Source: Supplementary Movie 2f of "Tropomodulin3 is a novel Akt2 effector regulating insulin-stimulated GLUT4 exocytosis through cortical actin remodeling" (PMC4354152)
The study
The authors work with cultured mouse 3T3-L1 adipocytes and test whether the actin-capping protein Tmod3 takes part in the insulin response (Akt2 signalling, actin, and the glucose transporter GLUT4).

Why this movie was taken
It belongs to a set comparing adipocytes with Tmod3 or Akt2 knocked down, or with Tmod3 knocked down and a mutant put back, each without or with insulin. Here Tmod3 is knocked down by shRNA and replaced by shRNA-resistant Tmod3-S71A, in which serine 71 is changed to alanine so that this site cannot be phosphorylated. The cell was serum starved for 2 h, then given 100 nM insulin at time zero, and kept at 37 °C. Red is Lifeact-tdTomato, a marker of filamentous actin. Imaging is live TIRF microscopy, which shows only about the lowest 200 nm of the cell, next to the coverslip. Single panel; one image every 15 s for 30 min. No clock or scale bar is visible in the two frames supplied.

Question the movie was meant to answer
How does filamentous actin at the cell edge and on the ventral surface behave over time after insulin in a cell carrying Tmod3-S71A?

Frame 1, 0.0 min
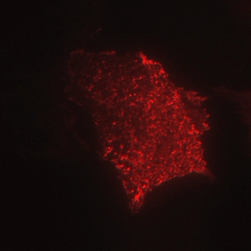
This is a cultured fat cell seen at its ventral cortex, the thin actin layer under the membrane where it rests on the coverslip. In adipocytes generally, insulin acts through PI3-kinase and Akt2 to bring GLUT4 vesicles to the plasma membrane, and it also remodels cortical actin, which is thought to help those vesicles dock and fuse. Tmod3 caps the slow-growing pointed ends of filaments, so it can set how long they last and how they reorganize. This cell relies largely on Tmod3-S71A, so the test is whether insulin can still remodel actin when serine 71 cannot be phosphorylated.

At time zero the cortex should still be close to its starved state. Lifeact shows F-actin gathered into many small puncta and short clusters, some perhaps forming tiny rings like the caveola-associated actin described in adipocytes, with few long stress fibres. One margin bows inward between two pointed corners, as expected of an edge under tension between adhesions. Elsewhere the edge carries short spikes and dense patches, but no broad, continuous lamellipodium. Actin is sparser toward one side, where the cortex may hold fewer filaments or sit farther from the glass, beyond TIRF's reach.

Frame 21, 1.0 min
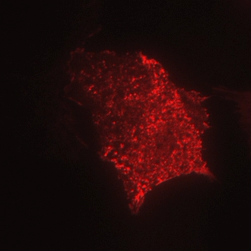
The cell's ventral actin is turning over without yet changing its overall layout, so one minute of insulin has not produced an obvious remodelling of the cortex. Small Lifeact puncta appear, fade and rearrange between images, while the coarser clusters along one side margin stay recognisable throughout. That suggests two populations: short-lived actin patches, and longer-lived assemblies perhaps held at adhesions or caveolae. Much of this flicker is probably basal turnover.

The edge shows only local changes. Straight actin segments along the thin, sparse end have given way to a fainter, scalloped rim, and F-actin looks denser at one of the two corners anchoring the inward-bowed margin. That margin has barely moved, so tension and adhesion there still balance, and no broad lamellipodium has formed. In other adipocyte work, PI3-kinase and Akt are activated within about a minute, with actin remodelling following over minutes, so this quiet cannot yet be blamed on S71A. The ventral side brightens slightly in a single step at 1 min, and the dim neighbouring cell brightens with it, so illumination or focus explains the rise better than new F-actin.

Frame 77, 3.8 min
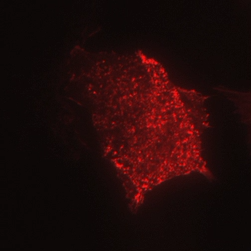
The cell is still remodelling its ventral actin in place, and nearly four minutes of insulin have not produced broad ruffling or spreading. Some Lifeact puncta come and go between images, but roughly two thirds of their positions are still occupied two to three minutes later, about twice the chance level, so much of the ventral actin sits at lasting sites. The outline and inward-bowed margin stay put, so adhesion and tension still hold the shape. Among the coarse clusters along one side margin, one condenses into a solid patch from about 3 min while several neighbours thin, so these assemblies remodel too, only more slowly.

The clearest local change is on the small, thin lobe at the cell's flank, where F-actin gathers gradually into a more continuous line along one edge. Newly assembled or bundled filaments could do this, as could a small fold settling against the glass.

The ventral signal is modestly weaker than at 3 min, and the neighbouring cell dims with it, so focus or illumination probably accounts for much of this. Muted remodelling would fit a need for serine 71 phosphorylation, but this cell alone cannot show it.

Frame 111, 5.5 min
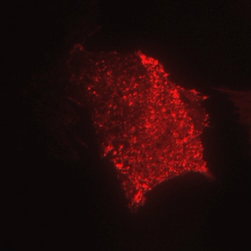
The cell keeps its cortex in steady local turnover, and at five and a half minutes insulin has still not driven broad ruffling or spreading. Some Lifeact puncta are replaced across the ventral surface while many hold their places, and the corner anchors and inward-bowed margin also hold, so adhesion and tension remain balanced. The coarse clusters along the side margin persist, the condensed one most strongly, which supports a slower-exchanging actin population there.

On the flank lobe, the line of F-actin described at 3.8 min has partly broken up into knots near the tips, so it was a passing rearrangement rather than the start of a stable protrusion. Where the lobe joins the main body, F-actin has gathered into a dense patch since about 4.5 min, and actin along the adjoining edge looks more confluent.

The overall ventral signal is flat until it jumps by about a tenth in the last image. The neighbouring cell jumps in the same image, so this is illumination or focus and not an insulin response.

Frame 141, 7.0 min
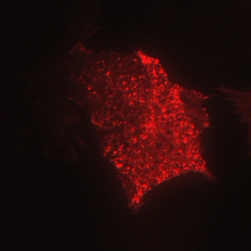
The cell is now reorganizing actin at two local sites. At the margin facing its sparse side, a short, curved line of F-actin appears around 6 min, extends inward with fine arcs beside it, and persists to 7 min, so it is more than the flicker of single puncta. It could be newly bundled filaments, a small membrane fold, or the rim of a patch changing its contact with the glass. Near the middle of the cell, puncta gather into a compact patch from about 6 min, perhaps at an adhesion or a site of repeated nucleation. The timing allows an insulin effect, but spontaneous remodelling would look the same.

Elsewhere, turnover continues. The dense F-actin where the flank lobe meets the main body loosens into discrete puncta without losing much signal, so filaments are being rearranged there and not simply removed. The lobe's upper edge has lost more of its F-actin line. The corner anchors, inward-bowed margin and slow coarse clusters hold. With no broad ruffling or spreading at seven minutes, the response remains modest and patchy, compatible with impaired signalling to actin through S71A but not proof of it.

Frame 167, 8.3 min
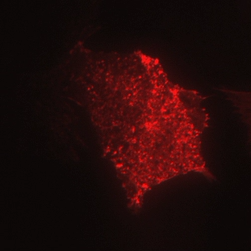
The cell has taken its local actin structure apart again: the curved F-actin line at the margin facing the sparse side thins from about 7.4 min, and by 8.3 min only scattered puncta remain. It lasted roughly two minutes, longer than single puncta but not a lasting rearrangement. Filament disassembly or a small membrane fold lifting off the glass would both explain this.

Puncta on that half of the cortex also become fainter and finer, while the central patch and the denser half better hold their F-actin. Such uneven loss argues against bleaching alone; local filament loss or reduced contact with the glass is more likely, on top of a slight general dimming.

Where the flank lobe joins the main body, the loosened F-actin draws together again into a compact knot without gaining signal, so filaments already there are probably being repacked. The lobe's upper edge regains a nearly continuous line, so this edge assembles and loses actin repeatedly. The outline, corner anchors and bowed margin hold. Past eight minutes, the cell shows local, reversible remodelling without broad ruffling; whether S71A limits it needs the wild-type comparison.

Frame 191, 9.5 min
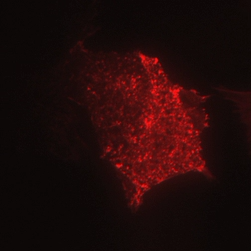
The cell continues to recycle ventral actin in place, and its cortex is becoming more unevenly organised rather than more active. On the half facing the sparse side, Lifeact puncta fade further, most clearly toward the far corner, while a loose group nearer the middle persists. The central patch also lasts through the interval, although its shape changes, suggesting that filaments are replaced within a longer-lived site. Behind the dense corner at the end of the cell, actin thins and leaves a narrower F-actin band along the edge. Local disassembly or slight lifting of the membrane could each explain this.

Where the flank lobe joins the body, the actin accumulation noted at 8.3 min is maintained, so it outlasts ordinary puncta. The lobe's upper edge again breaks into short pieces, another reversal there. The outline and bowed margin barely move. At nine and a half minutes, insulin has still produced no broad ruffling or spreading, compatible with limited remodelling in the S71A cell but not proof that the mutation causes it.

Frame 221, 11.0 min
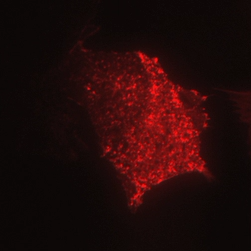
The cell is spreading its ventral F-actin more evenly, dissolving some of its longer-lived assemblies as it does so. The central patch stays compact until about 10.2 min, then loosens, and by 11 min its site is part of a broad field of closely spaced puncta. One coarse cluster on the side margin also fades, while the one beside it persists, so even these slow sites have finite lifetimes. Where the flank lobe joins the body, the dense knot shrinks to a narrower strip, so that accumulation was temporary too.

Late in the interval, Lifeact signal rises across the denser half, and some puncta return on the half facing the sparse side. Actin released from the clusters might feed new small patches, but closer membrane contact or focus could also brighten the cortex. The outline and bowed margin hold. At eleven minutes, insulin is accompanied by redistribution of cortical actin without broad ruffling, and only the comparison cells can show whether S71A restrains it.

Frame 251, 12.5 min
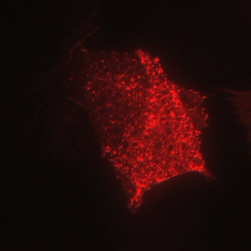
The cell rebuilds F-actin at the central site that had loosened by 11 min. A compact patch returns there from about 11.5 min, is strongest near 12 min and is slightly looser by 12.5 min. This qualifies the 11-min reading: the site was not lost, and filaments probably assemble repeatedly at a persistent spot, although local changes in contact with the glass could look similar. The even spread of actin was also brief, since the half facing the sparse side has again become finer and dimmer around its middle while the denser half keeps its signal.

Along the inward-bowed margin, F-actin forms a more continuous band by 12.5 min, clearest beside the two corner anchors. Because the arc barely moves, this may be bundling that reinforces an edge under tension, rather than protrusion. The flank lobe's upper edge loses actin once more. At 12.5 min, insulin has still not produced broad ruffling, and remodelling stays local and mostly reversible.

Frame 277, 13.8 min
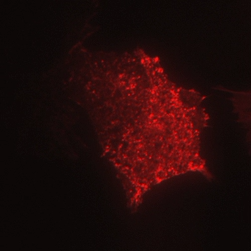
The cell takes its central F-actin patch apart again: the patch is compact until about 12.7 min, then loosens into separate puncta, and by 13.8 min only a diffuse remnant marks the spot. This second cycle of gathering and dispersal at one place supports a persistent site that recruits filaments intermittently, perhaps at an adhesion or a region of close membrane contact.

The band along the inward-bowed margin also proves temporary. It becomes patchier between the corners, while F-actin collects into a knot just inside one corner and, from about 13.6 min, a small ring-like cluster behind the arc. Because the arc keeps its shape, its tension apparently does not need a continuous ventral bundle, or the bundle has partly lifted out of TIRF range.

At the dense corner at the end of the cell, the edge has begun to move: from about 13 min a small, faint tip pushes out beyond the dense actin. It may be a narrow protrusion driven by new filaments, or a strip of membrane coming down onto the glass. Ventral signal falls in the last image, as it does in the neighbouring cell, so focus or illumination probably contributes. Nearly fourteen minutes into insulin, the cell shows no broad ruffling or spreading.

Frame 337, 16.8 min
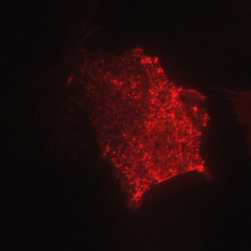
The cell is concentrating F-actin at its edges again while its ventral network keeps turning over. Along the inward-bowed margin, the patchy band becomes a thin, nearly continuous line by 16.8 min, and the broad knot at one corner condenses toward its tip. The arc barely moves, so bundling of filaments under tension, probably by myosin, is likelier than protrusion. The ring-like cluster behind the arc remains recognisable until about 16.3 min, then merges into the surrounding puncta, so it outlasted ordinary puncta.

The small tip at the dense end corner keeps extending and fills with F-actin, which forms a ring-like knob there by about 16.8 min. Two other sites brighten from around 15 min and persist: a short F-actin streak on the sparse side, perhaps at an adhesion, where a fainter one had shown at 2–3 min, and a compact spot within the thin flank region, brightest at the end. The flank lobe's upper edge also regains its line.

Ventral signal dips, then partly recovers, mostly where the lobe meets the body; new filaments or closer membrane contact could explain this. The central site does not regain its compact patch. Nearly seventeen minutes into insulin, remodelling remains local: one narrow tip has advanced, without broad ruffling.

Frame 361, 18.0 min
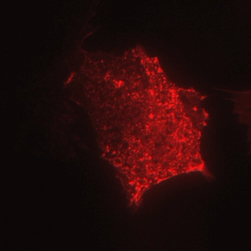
The cell is strengthening F-actin at its anchor points while ventral turnover continues. Around the corner beside the flank, the condensed knot spreads inward by 18 min into a broader wedge behind the bowed margin, and at the opposite corner clustered puncta give way partly to short streaks running toward the tip. The arc holds its place, so filaments are probably being bundled and aligned along lines of tension, although closer contact with the glass could add signal. The streak on the sparse side lengthens and sharpens, which strengthens the case for an adhesion-linked bundle.

Other sites lose actin: the compact spot in the thin flank region shrinks, the lobe's upper edge breaks up near its tip, and the coarse side-margin clusters separate into finer puncta. A loose group on the half facing the sparse side tightens into a compact patch as its surroundings dim. Eighteen minutes into insulin, this S71A cell redistributes F-actin locally without broad ruffling or spreading.

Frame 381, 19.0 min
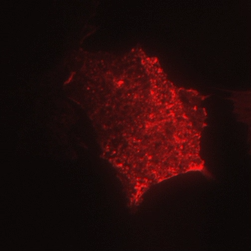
The cell is now aligning some of its ventral actin into short linear arrays. In the middle of the denser half, puncta give way from about 18.5 min to a faint line, and by 19 min one or two roughly parallel, beaded bands run toward the flank lobe. Puncta may be linking into bundles, perhaps drawn together by myosin, but a shallow membrane fold touching the glass could look the same. Similar lines earlier lasted about two minutes, so persistence will be the test.

At the corner beside the flank, F-actin stays dense but is confined more tightly to the edge, while the short streaks at the opposite corner largely return to clustered puncta, so that alignment was brief. The adhesion-like streak and compact patch on the sparser half persist. The flank lobe's upper edge regains its line, with a fine spike at its tip, while its outer edge thins. At 19 min, there is still no broad ruffling or spreading.

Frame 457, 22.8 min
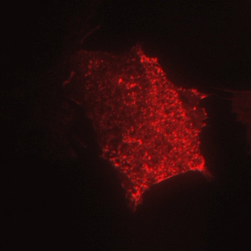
The cell dissolves the linear arrays seen at 19 min within about a minute and returns the denser half to closely spaced F-actin puncta. The arrays failed the persistence test, so they were a brief alignment of filaments or a passing membrane fold, not lasting bundles.

The corner beside the flank also gives up its reinforcement: its dense F-actin wedge narrows after about 20.2 min, and by 22.8 min a ring-like cluster sits just inside the tip. The bowed margin stays put, so holding this edge evidently does not require the full wedge near the glass. The adhesion-like streak on the sparse side thins and dims, perhaps as its bundle disassembles or its contact loosens, while the compact patch nearby persists in smaller form. The flank lobe concentrates actin at its tip.

At the end, signal rises over the denser half and a short row of clusters appears near its inner side; new assembly or closer contact could explain both. Broad ruffling and spreading remain absent.

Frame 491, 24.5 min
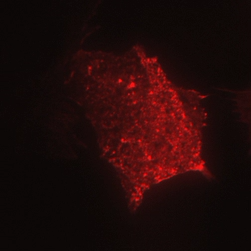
The cell is building compact F-actin sites on its sparser half while the rest of the cortex stays in local turnover. Near the thin, sparse end, a loose ring of small puncta condenses from about 23 min into an elongated cluster that lasts to 24.5 min. In the paired spots nearer the middle, one likewise condenses from an elongated cluster into a compact patch. Podosome-like or adhesion-linked assembly could do this, as could membrane settling onto the glass.

Across the denser half, puncta hold until about 23.4 min, and by 24.5 min the field is finer and dimmer, with a smoother zone in its interior. Most of this dimming comes in one image and the neighbouring cell dims as much, so focus or illumination probably explains the general fall; only the smoother zone, which loses signal relative to its surroundings, points to local clearing of filaments.

The ring-like cluster at the corner beside the flank fills in within about half a minute, leaving a solid F-actin knot at the tip, so this anchor alternates between open and compact forms. The row of clusters on the inner side persists but thins to separated spots, and the adhesion-like streak fades further. The bowed margin holds, and nearly twenty-five minutes into insulin there is still no broad ruffling or spreading.

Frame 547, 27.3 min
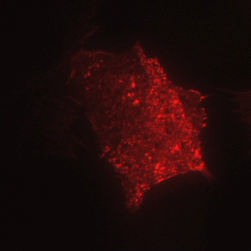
The cell is redistributing its ventral F-actin into new local sites while much of the interior stays finer and dimmer than before. In the denser half, a small F-actin-poor patch deepens in the smoother zone, is distinct by about 25.9 min and is rimmed by an arc of actin at 26.3 min. The rim then breaks up, but the gap remains, either because filaments were cleared locally or because the membrane there lifted slightly. A compact patch forms nearby at about 26.3 min and persists. Behind the bowed margin, puncta briefly line up as short parallel streaks, then gather into a cluster by 27.3 min.

The solid knot at the corner beside the flank loosens as F-actin accumulates just up the adjoining edge, another reversal of that anchor. On the sparser half, one of the paired spots fades while spots beside the other strengthen, so this zone outlasts its individual patches. The cluster near the sparse end separates into a chain of spots, and a thin, nearly continuous F-actin line forms along the margin beyond it, so this edge is being reinforced without visibly advancing. At the dense end corner, the protruding tip is now a narrow spike. The flank lobe regains a curved edge line. The bowed margin holds, and at 27.3 min insulin is still not accompanied by broad ruffling or spreading.

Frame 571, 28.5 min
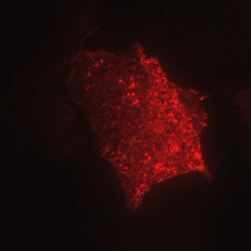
The cell partly refills the actin-poor gap in its denser half: the gap is still plain at 27.7 min and by 28.5 min it is shallower, with puncta closing in around a remnant. The clearing was therefore at least partly reversible, like earlier losses. Lifeact signal also steps up in the last image, but it does so on both halves of the cell and in the neighbouring cell, so illumination or focus explains that general rise better than renewed assembly.

Just up the edge from the flank-side corner, F-actin condenses into a compact knot by about 27.5 min and persists, with a looped arrangement between it and the tip. This anchor is apparently shifting filaments along the edge rather than losing them. The cluster behind the bowed margin loosens into smaller puncta, and the flank lobe's edge line breaks up again. On the sparser half the spot group persists and gains a brighter member, and the chain near the sparse end concentrates into a few brighter spots.

The bowed margin holds. At 28.5 min, insulin is still accompanied by local, reversible turnover without broad ruffling or spreading; attributing that to S71A needs the comparison cells.

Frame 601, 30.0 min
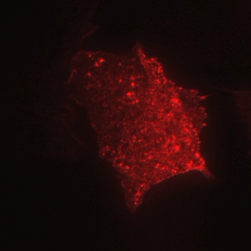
The cell ends the half hour still recycling F-actin locally, concentrating some of it in compact spots. Where the main body meets the flank lobe, a patch gathers from about 29 min and is distinct by 29.5 min. In the spot group on the sparser half, one member strengthens from about 29.5 min while its neighbours shrink, and near the sparse end two or three spots become the strongest on that side. These could be sites of repeated filament nucleation or of closer membrane contact.

Signal over the denser half climbs by roughly a tenth until 29.8 min, then drops by about as much in the last image. So abrupt a change is probably focus or membrane height rather than filament loss. The knot beside the flank-side corner shrinks but persists, and the cluster behind the bowed margin splits into separate spots.

The bowed margin holds, and the only lasting advance of the outline is the narrow tip at the dense end corner, now about 4% of the cell's length beyond its starting point. Across 30 min, insulin is accompanied by local ventral turnover and edge bundling, without broad ruffling or spreading. That is compatible with S71A failing to restore insulin-driven remodelling, a reading that rests on the companion cells.

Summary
Insulin acts through PI3-kinase and Akt2 to mobilise GLUT4 vesicles and remodel cortical actin. Tmod3 caps filament pointed ends; other work reports that Akt2 phosphorylates it at serine 71 and that this regulates insulin-induced cortical remodelling (PMC8095187). In this Tmod3-S71A adipocyte, Lifeact shows ventral F-actin mostly as puncta. Some flicker within a minute, but about six in ten sites are still occupied after five minutes, twice the chance level, with slower clusters at one side margin and denser actin at corner anchors. No broad ruffling or spreading followed insulin. Instead, local structures formed and dissolved: a curved line at the sparse-side margin (about 6–8 min), a central patch that gathered at about 6 min, loosened by 11 min, returned by 12 min and dispersed by 13.8 min, and linear arrays near 19 min. The bowed margin gained a thin F-actin line by 16.8 min, still visible at 22.8 min but less continuous at 30 min. The outline held, apart from a narrow tip that grew from the dense end corner after about 13 min, by about 4% of the cell's length. The sparser half became finer between a few strong compact spots, including a group near the sparse end from about 23 min. General rises and falls of signal, often in single images, are largely shared with the neighbouring cell and so reflect mainly focus or illumination.

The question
In this S71A cell, F-actin at the edge and ventral surface keeps turning over after insulin, but remodelling stays local and mostly reversible. The edge forms temporary bands, knots and one narrow tip, without a sustained, broad lamellipodium or ruffles, and ventral signal shows no sustained gain. The companion movies, one cell each, show what is missing. A control adipocyte given insulin builds continuous peripheral F-actin bands from about 9 min and gains roughly 70% in ventral signal. An S71D cell extends broad lamellae by about 6 min and brightens more than twofold, although focus may contribute. The unstimulated S71A cell has much the same puncta and steady outline as this one, and its puncta persist no longer. This fits a need for serine 71 phosphorylation, but single cells cannot settle it, TIRF misses dorsal ruffles, and the movie has no pre-insulin baseline of the same cell; many cells and a wild-type rescue are needed.

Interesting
First, some sites recruit F-actin repeatedly, notably the central patch (about 6–10 min and again near 12 min) and the sparse-side streak (2–3 min and again from 15 min). They could be adhesions, caveolar regions or persistent nucleation sites. Confidence is moderate for recurrence, low for identity; dual-colour TIRF with paxillin, caveolin-1 or Arp2/3 would test this.

Second, the bowed margin holds while its F-actin line comes and goes (12.5, 13.8 and 22.8 min). Its tension may be carried by actin above the TIRF layer or by the anchors. I am confident the arc is stable, unsure why; combined TIRF and confocal imaging, traction microscopy and laser cutting of the arc would help.

Third, the flank-side corner shows a ring-like cluster at 22.8 min that becomes a solid knot by 24.5 min, while compact spots gather on the sparser half and strengthen to 30 min. These could be podosome-like or caveola-associated assemblies, or membrane contacts. Confidence is low; vinculin, cortactin and a membrane marker, with GLUT4 imaging, could distinguish them and show whether vesicles fuse there.

